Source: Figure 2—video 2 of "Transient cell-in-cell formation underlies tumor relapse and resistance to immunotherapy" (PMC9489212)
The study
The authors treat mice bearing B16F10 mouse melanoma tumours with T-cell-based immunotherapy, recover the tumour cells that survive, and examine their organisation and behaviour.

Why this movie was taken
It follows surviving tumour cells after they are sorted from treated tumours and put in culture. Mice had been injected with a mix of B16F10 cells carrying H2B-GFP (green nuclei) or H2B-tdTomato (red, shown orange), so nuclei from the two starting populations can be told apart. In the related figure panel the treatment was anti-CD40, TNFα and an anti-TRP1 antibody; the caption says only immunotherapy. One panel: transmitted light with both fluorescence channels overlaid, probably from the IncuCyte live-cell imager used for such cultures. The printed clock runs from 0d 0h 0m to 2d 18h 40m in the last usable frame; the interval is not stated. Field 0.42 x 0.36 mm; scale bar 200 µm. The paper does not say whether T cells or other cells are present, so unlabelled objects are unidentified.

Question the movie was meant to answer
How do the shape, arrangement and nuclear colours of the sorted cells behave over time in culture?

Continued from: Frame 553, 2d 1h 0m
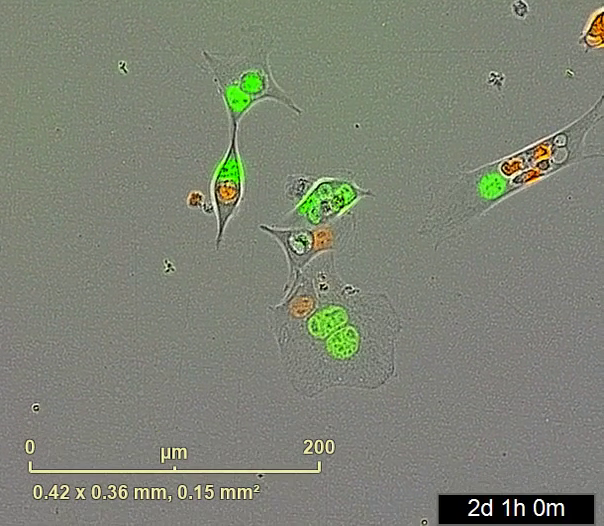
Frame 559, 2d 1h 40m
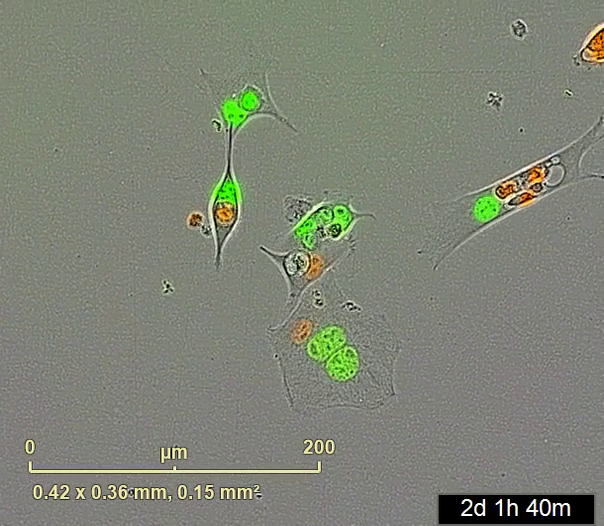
The tdTomato cell in the middle now looks more convincingly like a host for its GFP-containing compartment. By 1 h 40 min its nucleus is pressed into a crescent against the round, rimmed compartment, as a vacuole-held cell would deform it, while the cell stretches spiky protrusions toward the GFP neighbour. The compartment's faint GFP is now nearly gone, though nearby GFP nuclei stay bright. Digestion would do this, but so would acidification alone, since GFP is quenched at low pH; tdTomato tolerates acid better, which may partly explain why it persists in the long GFP cell.

In that cell, one clear vacuole widens to about 14 µm by 1 h 20 min as its neighbour shrinks, suggesting fluid transfer or partial vacuole fusion. The broken tdTomato bodies change little.

The middle GFP cell's lobes become distinct rounded units around dark inclusions, so an indented nucleus and several nuclei both remain possible. The upper link lengthens slightly but holds, and the tdTomato cell at the binucleate cell's edge keeps its separate nucleus.

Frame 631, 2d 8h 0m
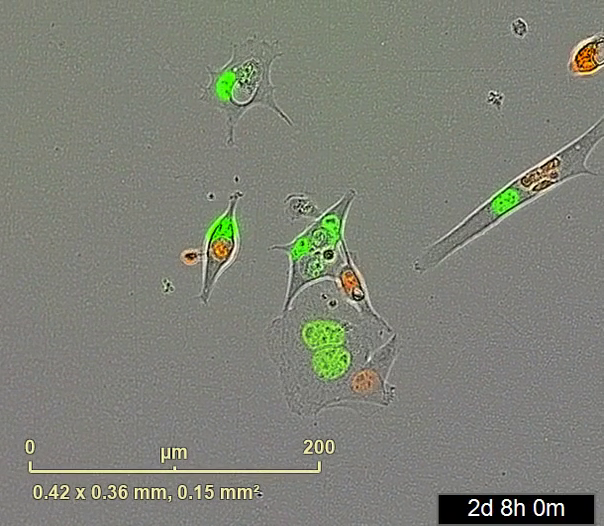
The survivors' inner partners now degrade in several hosts. In the released GFP cell, the nested reading gains over a binucleate one: the rimmed GFP body turns granular by 3 h 40 min and loses most of its label by 8 h. A compartment about 30 µm long swells around it and presses the other GFP nucleus aside, as a dying cell inside a vacuole would. Lysosomal digestion is likely, though acid quenching or lysis could also remove GFP.

In the long GFP cell, the clear vacuoles disappear and the tdTomato bodies condense and dim, strengthening degradation. The middle tdTomato host's compartment shrinks from about 17 to 8 µm while the host crawls along the GFP cell's flank.

The upper link breaks by 2 h 40 min; the mixed body recoils into a sphere, as released tension would cause, then re-spreads with tdTomato still unmixed. The other tdTomato cell crosses the lowest cell, mostly between 5 h 40 min and 7 h, then shows its own pointed margin, so it is a separate migrating cell.

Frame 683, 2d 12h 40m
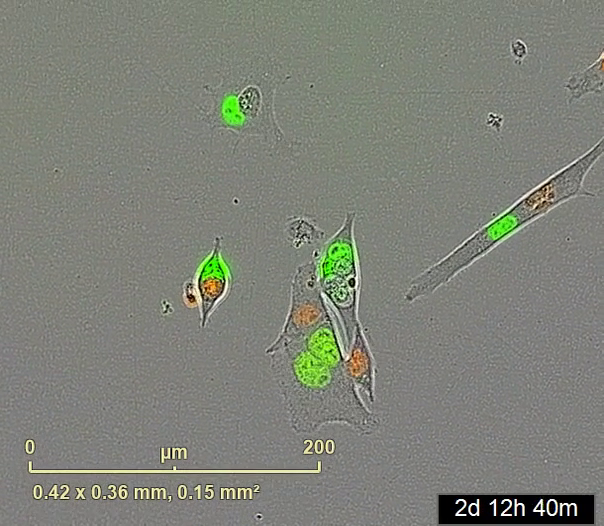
The survivors keep breaking down inner partners while free tdTomato cells crawl among living neighbours. In the released GFP cell, the compartment's clear space closes by 9 h 40 min. It shrinks from about 30 to 22 µm and loses its last GFP, while the host stays flat beside an intact-looking GFP nucleus; lysosomal digestion with fluid resorption probably does this. In the long GFP cell, the separate tdTomato bodies collapse into one dim granular patch.

The tdTomato host leaves the GFP cell's flank by 8 h 40 min and re-spreads at the lowest cell's edge. Its refractile compartment dwindles to a sliver by about 11 h and is indistinct by 12 h 40 min, so its content was digested or possibly expelled. The other tdTomato cell crosses beneath or over the lowest cell to the opposite flank, then climbs toward the middle GFP cell, which narrows into a spindle. Even close contact leads to no visible nesting here.

In the left-hand mixed cell, tdTomato stays rimmed beneath GFP, without reporter mixing, so not every inner partner is degrading.

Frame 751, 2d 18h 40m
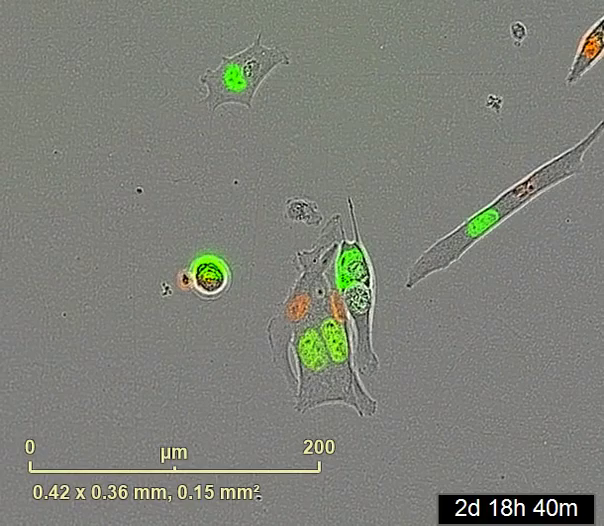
The survivors end the recording with hosts alive and their inner contents still shrinking. In the released GFP cell, the compartment falls from about 22 to 14 µm while the host draws up into a sharper, polygonal shape around a rounder GFP nucleus, as expected if digestion relieves pressure. The long GFP cell's tdTomato patch fades to small fragments beside its smooth nucleus.

The middle GFP cell's lower unit becomes a granular sphere with little GFP, beside a nucleus indented by another rimmed body. At least some of its units are therefore probably inner cells being degraded rather than nuclei sharing its cytoplasm. The two tdTomato nuclei below it sit side by side from 14 h 40 min to 15 h 40 min, then separate unmixed, though which cell is which becomes uncertain.

The left-hand mixed cell rounds up by 17 h 40 min, its tdTomato fainter: detachment, early death or mitosis are possible. The lowest cell's paired nuclei keep the tdTomato-range signal they have carried since their inner bodies faded, and it rises slightly, from about 0.44 to 0.49 of GFP, while other GFP nuclei stay mostly near 0.2. Simple GFP bleed-through would not rise while GFP holds steady, so shared or taken-up histone is possible; stray light from the adjacent tdTomato cells is the main alternative.

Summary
B16F10 cells that survived immunotherapy start as rounded singles and tight GFP–tdTomato or GFP-only groups (0 h). Adhesion, probably with actomyosin tension, draws several groups into compact bodies by 3–5 h. Over the next day, nesting is often reversible: partners enter shared outlines, emerge alive and rejoin (10 h to about 1 d 8 h). Several cells also divide in this period, some within groups: the isolated tdTomato cell at 13 h and its daughters at about 1 d 4 h, and probably members of the lowest, top-centre and middle groups between 16 h and 23 h. Cell–cell adhesion at first seems to outcompete attachment to the dish.

From about 1 d 12 h, more hosts spread into thin, polygonal or spindle-shaped cells. Some groups separate: a GFP cell leaves the upper cluster by 1 d 17 h 20 min, and two tdTomato cells leave the middle one by 1 d 23 h. Other inner bodies become rimmed, granular and smaller. The lowest cell loses its tdTomato bodies by 1 d 13 h 20 min. The long GFP cell's tdTomato bodies break up from about 1 d 21 h, leaving small fragments by 2 d 18 h 40 min. Digestion by living hosts is the likeliest explanation; in entosis elsewhere, vacuole pH stays stable around live inner cells and drops sharply as they die [PMC7822940].

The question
The movie answers this partly. Shape is clear: compact, rounded cells at 0 h are mostly spread and migratory by 2 d 18 h 40 min, though one mixed cell is round again. Mixed arrangements come apart by release of living partners (1 d 17 h 20 min to 1 d 23 h) or loss of inner ones (1 d 12 h to 2 d 18 h 40 min). GFP and tdTomato nuclei mostly stay distinct, favouring cell-in-cell arrangements over stable fusion; the lowest cell, whose GFP nuclei carry a weak tdTomato-range signal, is a possible exception. Single-plane imaging without a membrane marker cannot prove enclosure everywhere, and the 0 h contacts may predate or follow sorting. One field without untreated cells cannot show that immunotherapy caused this.

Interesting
1. The lowest cell ends with two large GFP nuclei that seem to come from one GFP mass splitting at about 21 h without lasting separation. Their tdTomato-range signal is about 0.37 of GFP after the inner tdTomato bodies are lost, and 0.49 at the end, against about 0.2 in most other GFP nuclei. Failed cytokinesis plus fusion, or uptake of histone from digested partners, could explain this. Confidence is high in two nuclei, moderate in the extra signal and low in its source, because display intensities and stray light limit it. Membrane labelling, spectral controls and DNA-content measurement would test it.

2. Division clusters early. The isolated tdTomato cell becomes four in about 29 h, and probable divisions occur in three mixed groups by 23 h, but no clear one follows in the tracked cells after about 1 d 7 h. In the middle host the cleavage furrow seems to regress around the inclusion, so carrying a partner may hinder cytokinesis, and later hosts may cycle slowly. Confidence is moderate. FUCCI with membrane labelling in nested, free and untreated cells would test it.

3. Engulfment may run both ways: a small GFP cell rounds up between two tdTomato cells at 1 d 8 h 20 min and becomes a rimmed compartment in one of them, which bends that cell's nucleus and then fades and shrinks (2 d 1 h 40 min to 12 h 40 min). Host role may depend on cell state, not starting lineage. Confidence is moderate. Confocal imaging with LAMP1 and pH reporters, with bafilomycin, would separate digestion from GFP quenching.

